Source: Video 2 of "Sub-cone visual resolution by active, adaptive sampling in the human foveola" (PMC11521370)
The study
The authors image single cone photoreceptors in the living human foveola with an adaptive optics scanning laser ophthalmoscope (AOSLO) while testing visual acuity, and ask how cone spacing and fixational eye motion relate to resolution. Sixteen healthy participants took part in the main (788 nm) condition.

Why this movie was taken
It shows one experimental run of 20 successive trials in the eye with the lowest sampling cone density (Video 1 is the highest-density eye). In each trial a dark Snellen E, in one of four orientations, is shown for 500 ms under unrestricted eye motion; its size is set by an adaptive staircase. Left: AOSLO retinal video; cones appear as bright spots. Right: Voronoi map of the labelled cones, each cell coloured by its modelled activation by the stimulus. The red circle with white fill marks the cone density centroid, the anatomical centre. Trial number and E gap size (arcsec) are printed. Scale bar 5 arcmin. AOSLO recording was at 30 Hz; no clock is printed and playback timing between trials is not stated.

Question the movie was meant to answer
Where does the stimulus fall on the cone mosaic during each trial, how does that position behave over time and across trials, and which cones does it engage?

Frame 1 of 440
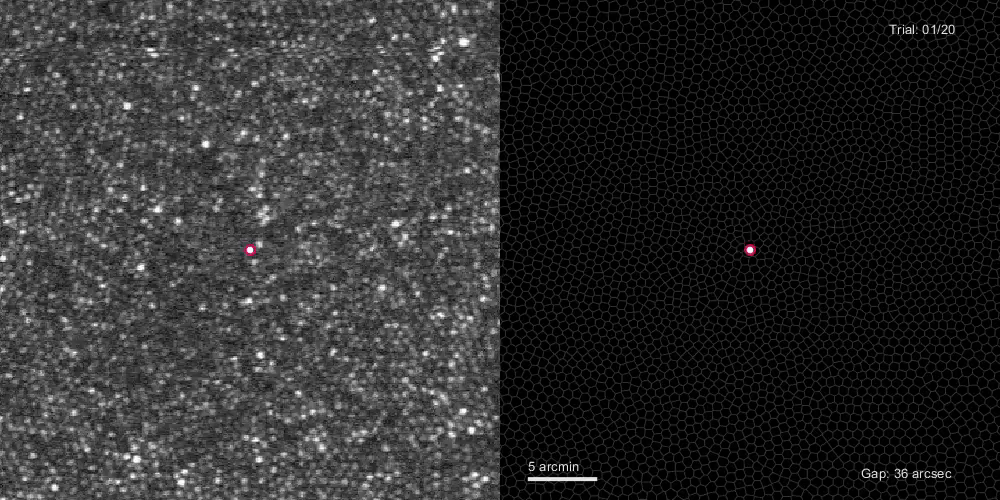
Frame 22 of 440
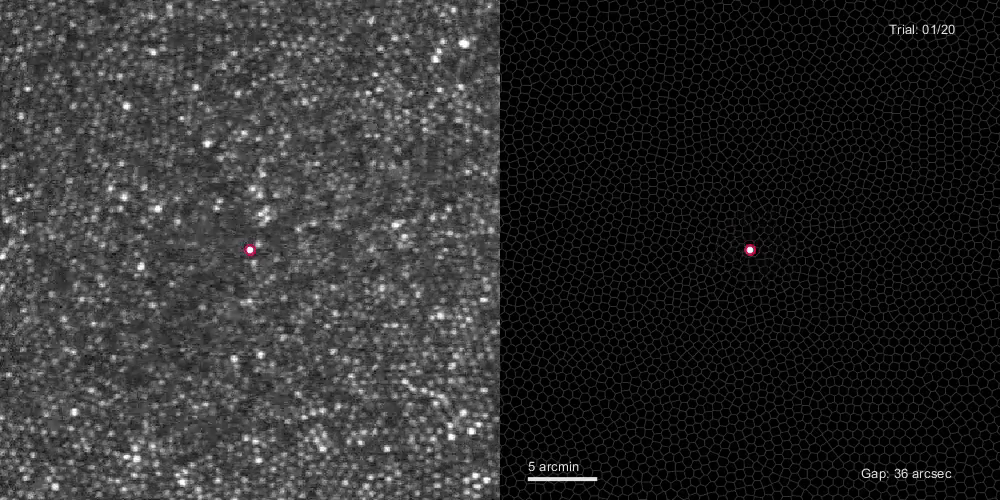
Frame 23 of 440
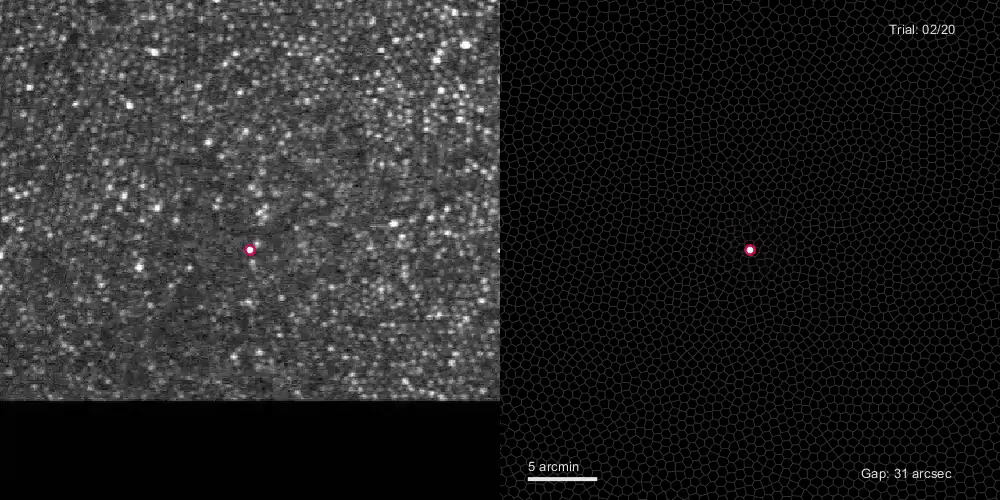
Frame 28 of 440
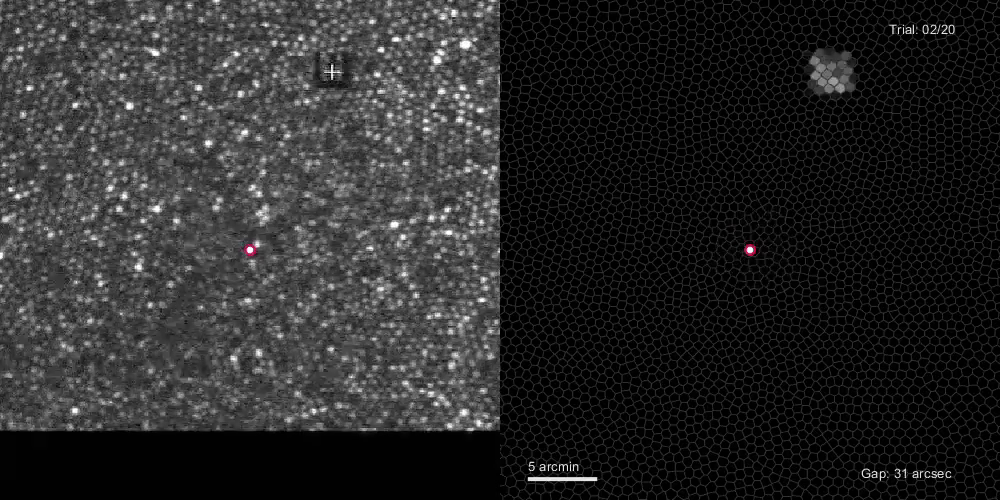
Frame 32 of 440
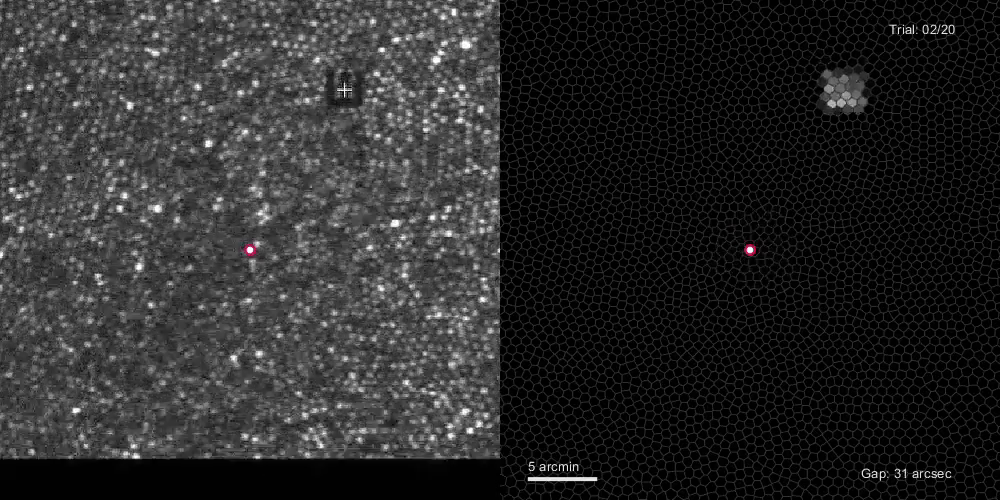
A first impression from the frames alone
A single reflector fades and returns independently of field-wide optical quality. Seen: it is conspicuous in trials 1-5, weak by about frames 113-138, hard to find through trial 13, visible again from frame 287 and among the brightest spots by 343-352. It also stays bright at 397-440, when the whole field is dimmer than in trial 13. Dim optics therefore cannot explain the earlier fading, and the coincidence with the recovery at 287 matters less than the summary suggested. Established: cone reflectance at near-infrared can vary over seconds to hours through interference between inner/outer-segment and outer-segment-tip reflections. Inference: a small outer-segment length or tip-phase change in this cone. A change in its pointing relative to the pupil, or a structure overlying the cone, is also possible.

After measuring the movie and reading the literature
One cone fades and returns, like others
A bright cone at the centre of a living human retina really does dim and brighten again over 20 trials without its neighbours following, but about 1 to 2 in 100 cones in this eye and in a second eye do much the same over 18 trials, so this is a strong example of a known, cone-by-cone drift in reflectance.

What cannot be tested here comes first: the cause. The movie carries no phase, outer-segment length, pupil position or clock.

Cones in the living human fovea return different amounts of infrared light, and a few stand out as bright points. The first reader picked one, about 12 arcmin left of and below the anatomical centre in the lowest-density eye, and said it alone faded and returned regardless of image quality.

The fading is real. The spot keeps its place on the mosaic in all 20 trials. Its contrast rises to 4.0 by trial 4, drops to 1.8 by trial 7, recovers to 2.6 by trial 13 and reaches about 6 at the end. From trial 4 to 7 its score fell 76%, while 25 other steadily bright cones fell 11%. Odd and even frames agree, and the fade survives a looser position match and removal of blurred trials. Overall dimming cannot account for it.

Parts of the description are wrong. The low point is at trials 7-8 and the spot was never lost. The return at frame 287 is mostly the whole field brightening, from 63.5 to 82.5, with no measurable change in normalised contrast; clipping could hide some. The final surge is partly shared by other bright spots.

It is not a lone event, though it is a strong one. Over trials 1-18, 26 of 2,045 cones show a deeper fade and return, and 33 of 1,722 in the other eye reach the same depth. Against this, over all 20 trials only 5 of 2,045 exceed it and 1 of 1,722 matches it; that larger depth depends on the last two low-contrast trials. The brightness pattern is nearly identical between halves of a trial (r=0.96) and 0.69 alike ten trials later, even falling with lag when bright cones are left out. Neighbours barely change together (r=0.04). Some shared variance remains.

The best explanation is drift intrinsic to each cone, a phenomenon already described (the founding paper reached only through citations). A small change in path length or scatter within the outer segment is likely but inferred. Simple interference between the segment's ends should be weak with this broad source; scatter within it could still interfere. A pointing change of this cone alone is not excluded.

The source paper does not report or plot this in its searched text or in any listed figure, all of which I opened. The finding is genuine but of a known kind.

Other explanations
1. Field-wide optics, tear film, focus or display gain: about 5% as cause of the fade, but it makes most of the jump at frame 287 and part of the trial 19-20 surge. For: field mean 80 to 63, then 82, then 58. Against: 25 steadily bright cones lost 11% while the target lost 76%.
2. Pupil-entry shift or regional cone tilt: about 4%. For: trials are self-paced with possible breaks, and there is some shared variance. Against: neighbour r 0.04. Pointing of one cone alone is not excluded and falls within the cone-intrinsic class.
3. Clipping: under 2%. Cannot create the dip in unclipped trials 7-13; it makes counts of deeper cones uncertain, since 3 of the 5 deeper cones are also clipped at times.
4. Misregistration or blur: under 2%. Against: odd/even, 5-px and blurred-trial controls all keep the fade.
5. Something overlying the cone: about 3%. Not directly tested; other cones do the same at separate places and times.
6. Slow bleaching by the imaging light: under 3%. Not directly tested; expected to be shared by neighbours, which is not seen.

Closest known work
Nearest opened: PMC8802026. Says cone reflectivity within a cone varies in time through interference, disc shedding, pigment and waveguiding, citing Pallikaris 2003; shows weakly reflecting foveal patches coming and going over weeks to months. Same: healthy foveal region, AOSLO, reversible. Differs: patches, far slower. 
PMC3829831 (opened): says baseline fluctuation of rods and cones has been tracked over minutes and hours by others; its own data are light-evoked, milliseconds. 
PMC7985087 (opened): states that reflectivity of individual cones in the normal mosaic is highly variable in space and time. 
PMC4488269 (opened): minute-scale near-infrared reflectance change during bleaching, averages only. 
Not opened: Pallikaris 2003 (not found), PMC3184867 and PMC3113600 (not open); known only by citation. 
Left as new: only the per-trial decorrelation numbers for two foveolas during an acuity run, not the phenomenon.

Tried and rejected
Masked Gaussian fit for clipped pixels failed in some trials (trial 5: 1.05 with error 18); as it stands it also ranks the spot 22nd of 104 in trial 17, which I attribute to masking its clipped core. Dropped for patch-registered peak contrast. Abrupt recovery at trial 14 rejected: normalised contrast unchanged. My earlier comparison of 32 cones here with 43 in Video 1 mixed spans (18 and 20 trials); replaced by 26 of 2,045 and 33 of 1,722, both over trials 1-18 (the odd/even requirement was applied to this eye only). Frame differences (output truncated after about trial 16) show ordinary trial boundaries and one low step at the start of trial 3.

